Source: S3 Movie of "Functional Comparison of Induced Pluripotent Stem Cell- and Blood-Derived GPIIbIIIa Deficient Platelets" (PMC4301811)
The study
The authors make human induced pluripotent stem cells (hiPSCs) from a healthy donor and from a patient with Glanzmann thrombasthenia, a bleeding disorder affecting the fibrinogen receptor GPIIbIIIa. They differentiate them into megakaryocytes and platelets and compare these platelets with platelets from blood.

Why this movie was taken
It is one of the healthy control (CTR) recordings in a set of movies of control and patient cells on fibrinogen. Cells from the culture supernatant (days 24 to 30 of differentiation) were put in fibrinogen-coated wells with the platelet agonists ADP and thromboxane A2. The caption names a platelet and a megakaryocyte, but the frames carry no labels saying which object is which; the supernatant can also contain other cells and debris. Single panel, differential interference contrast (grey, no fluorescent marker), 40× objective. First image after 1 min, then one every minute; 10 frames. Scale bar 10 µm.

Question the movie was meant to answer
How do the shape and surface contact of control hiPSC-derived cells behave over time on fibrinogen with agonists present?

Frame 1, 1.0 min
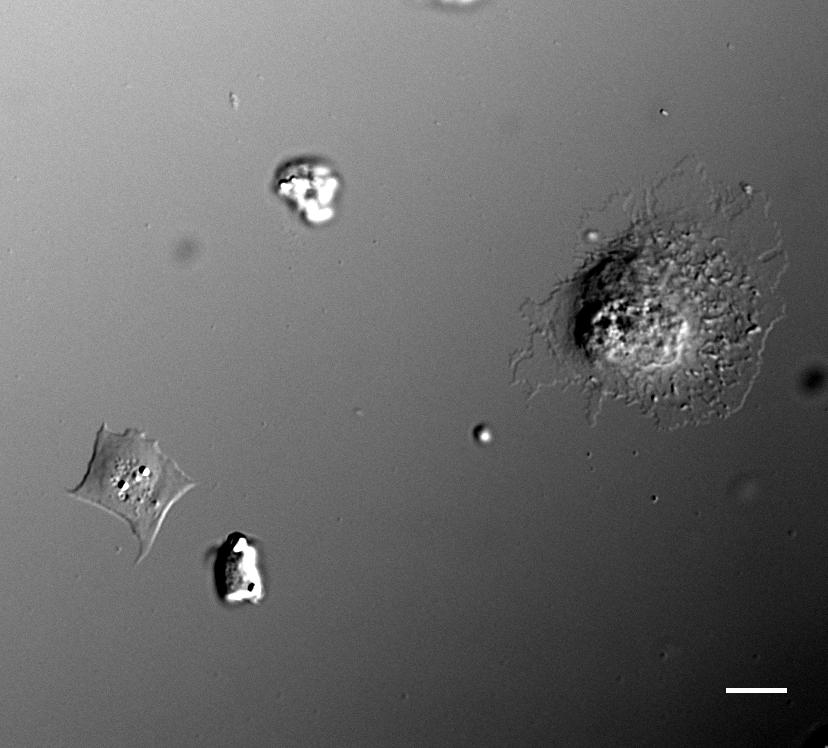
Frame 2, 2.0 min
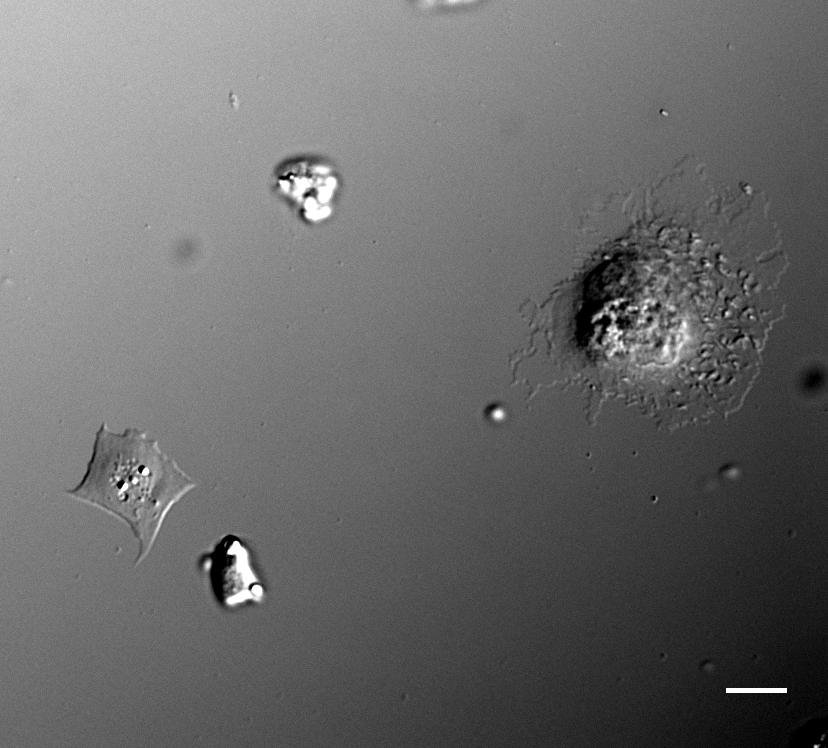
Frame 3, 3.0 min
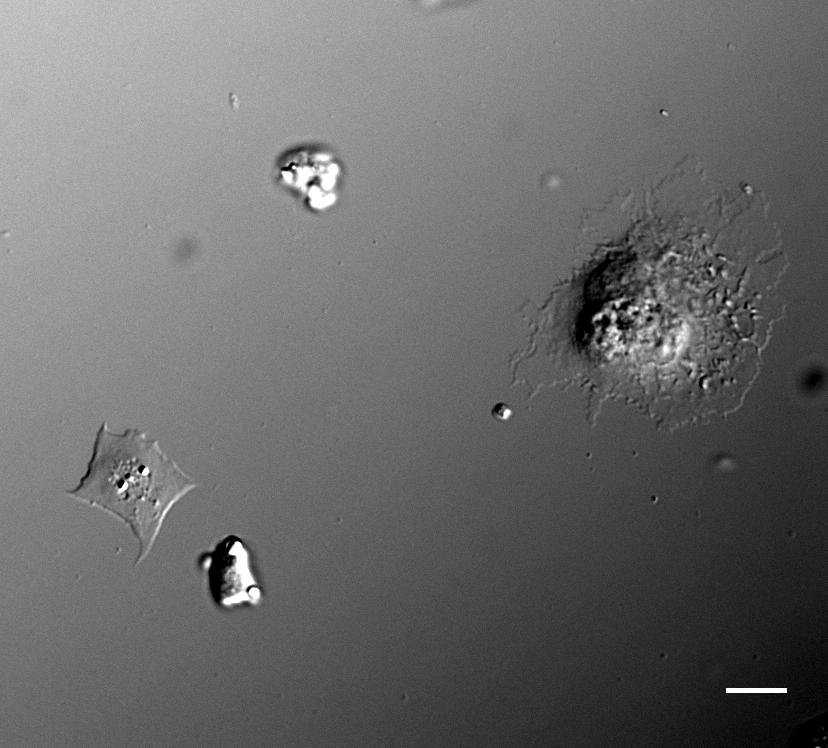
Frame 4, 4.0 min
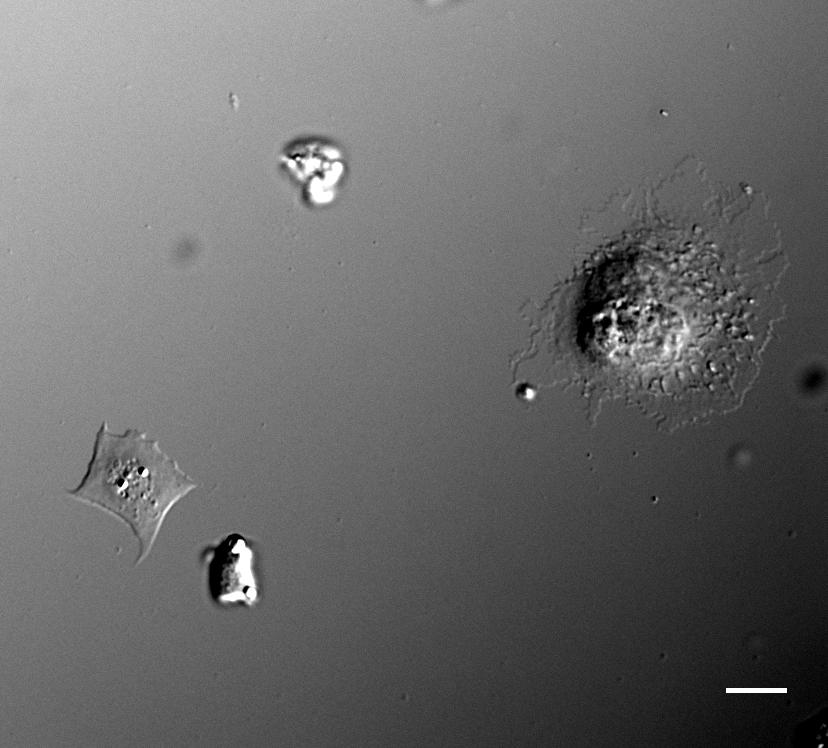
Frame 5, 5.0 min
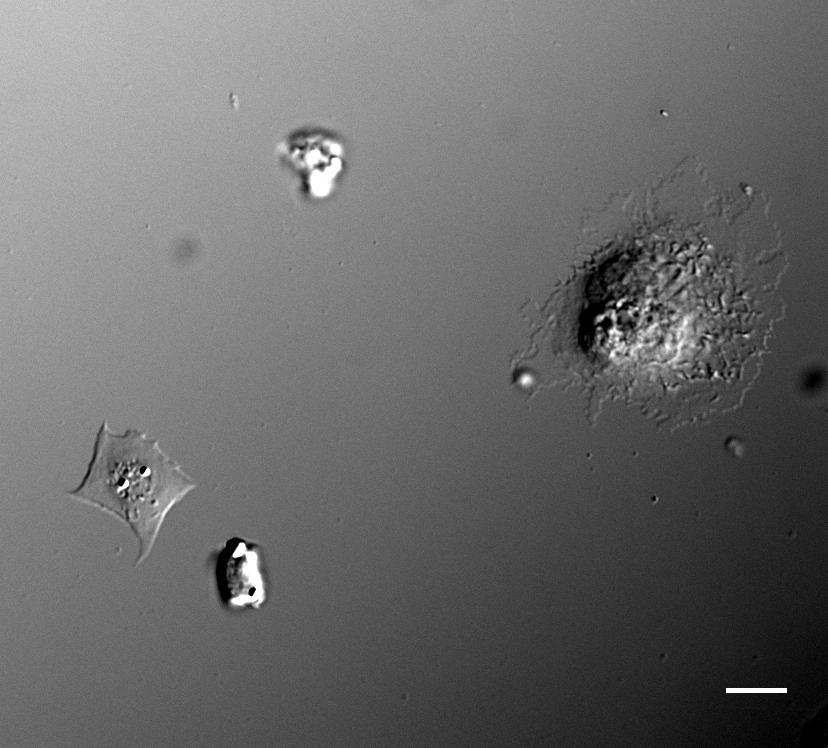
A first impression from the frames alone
A nearly frozen contact margin surrounds a dorsal surface that renews every minute. Seen: most of the margin, including small curls, keeps its path for nine minutes, while folds and rounded profiles around the body are replaced between almost every pair of frames. Known: a living spread edge usually fluctuates as actin polymerises and retracts. Inference: actomyosin activity may be confined to the upper surface while the rim is arrested, or the thin ragged sheet may be membrane left behind by an earlier, wider spread. The background does not explain this split between a still rim and an active top.

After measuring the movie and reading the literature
Still rim, churning folds, one edge retracting
In one large spread control cell most of the traceable thin rim stays put to within a fraction of a micrometre for nine minutes while folds around the cell body are replaced every minute, but the lower right edge slowly pulls inward by about 1 to 2.6 micrometres.

First, what could not be tested: there is no actin, membrane or contact label, no z-stack and no inhibitor, frames are a minute apart, and only one large spread control cell exists. Cause and mechanism are therefore untested.

In that one cell, two territories are clear. Along the top, the outline still correlates at 0.79 after nine minutes and has moved no more than 0.15 px. In the collar of folds right of the body, correlation falls to 0.13 in one minute and to zero soon after, while the thick core decays slowly, from 0.85 to 0.25. Core and rim persist in the same frames, so focus and shaking do not explain the renewal.

"Nearly frozen margin" is too broad. Only 24 of 36 sectors keep a correlation above 0.5; some of the others are crossed by particles or reached by folds. Between about 42 and 60 degrees below the right horizontal the edge retracts steadily by 1.0-2.6 µm. The outer sheet is also not as quiet as glass: temporal SD is 1.40-2.41 against 1.05-1.17. Both points weigh against abandoned membrane, though DIC cannot exclude it for the still upper and left sectors.

The still rim is not special to this cell. The platelet-like cell in the same movie keeps its rim at 0.86 after nine minutes while its interior falls to -0.02, and S1 does the same over five minutes (0.75 against 0.02). S2 goes against a general split: rim and interior both persist. In the two platelets the moving interior looks like granules, not folds. The measure can see a moving rim: the GT megakaryocyte in S6 gives 0.15 where this cell gives 0.69, and the GT platelet in S5 gives 0.12. A still rim in 4 of 4 control and 0 of 2 GT hiPSC-derived cells fits the known adhesion defect, but these are selected, unmatched cells.

The best reading (about 75%) is ordinary: the lamella has settled in most sectors, one sector retracts, and ruffles turn over at its inner border. The nearest opened paper separates edge activity from body protrusions in spread platelets (PMC5500533); ruffles arising on the upper surface or lifting off attached lamellipodia are also known (PMC8042924). Actomyosin confined to the upper surface is not shown.

The source paper labels lamellipodia and bodies in still images (S4 Fig) and cites the movie only for spreading; Fig 4 uses other movies. Whether the cell is a megakaryocyte or a monocyte-derived cell from the same culture is open.

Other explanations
1. Upper/left sheet is membrane left by an earlier, wider spread: about 15%. For: thin ragged outline, fixed strands, low motion; DIC cannot separate residue from a very thin live sheet. Against: interior boxes vary more than glass (1.40-2.41 against 1.05-1.17), although residual registration error and out-of-focus light from the body could add to this; the lower right rim retracts as part of the cell; no sector was seen to be abandoned.
2. Fold change from focus or vibration: below 5%. Against: core and rim persist in the same frames.
3. Dying cell with passive surface debris: about 5%. Against: organised collar and steady directed retraction.
Cell identity is a separate uncertainty: no marker, and monocyte-like cells arise in the same culture. A ruffling macrophage-like cell is not excluded.

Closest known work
Nearest: PMC5500533 (opened in passages), SICM of spread human platelets. Same: after spreading, edge activity and protrusions on the body are mapped as separate modes at constant area; ADP-treated platelets are quiet apart from slight edge movements. Differs: platelets, not a large nucleated cell; strong body activity needed thrombin and came together with an active lamellipodium.
PMC8042924 (opened in passages): sheet-like dorsal ruffles driven by Rac1, arising spontaneously or lifting off attached lamellipodia. Same kind of fold; no comparison with the rim.
PMC7281675 (opened in passages): platelets on fibrinogen pass from a dynamic to a stable attached phase; no dorsal folds.
PMC12355061 (opened in passages): flat, stiffer platelet lamellipodium and higher, softer body; no fold turnover.
PMC11507850 (not opened, abstract only): review of dorsal ruffles.
Left as new: only the measured side-by-side of a mostly still rim, a minute-scale fold collar and one retracting sector in one unlabelled hiPSC-derived cell.

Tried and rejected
Box phase correlation at lower right, bottom, left tail and upper left gave meaningless jumps of up to 37 px, because folds and particles share the box; replaced by radial edge tracking. The ridge-mask correlation that rises with lag (0.77 to 0.88) was not used: frames are unevenly weighted and particles cross the mask. Edge tracking is unreliable where it jumps between the edge and nearby folds (-26, -18, 6, 14-26, 335 degrees) and failed at 235 degrees. My first reading that the outer sheet is as quiet as glass was wrong: boxes away from the outline are noisier than glass. Some low-correlation sectors are crossed by drifting particles or reached by folds. S6 registration rests on one speck, though its rim visibly remodels. In the S5 crop the mask was automatic and not displayed, with a floating body nearby; its rim change is plain by eye. Literature search for residual membrane sheets found only migrasome and retraction-fibre reviews.

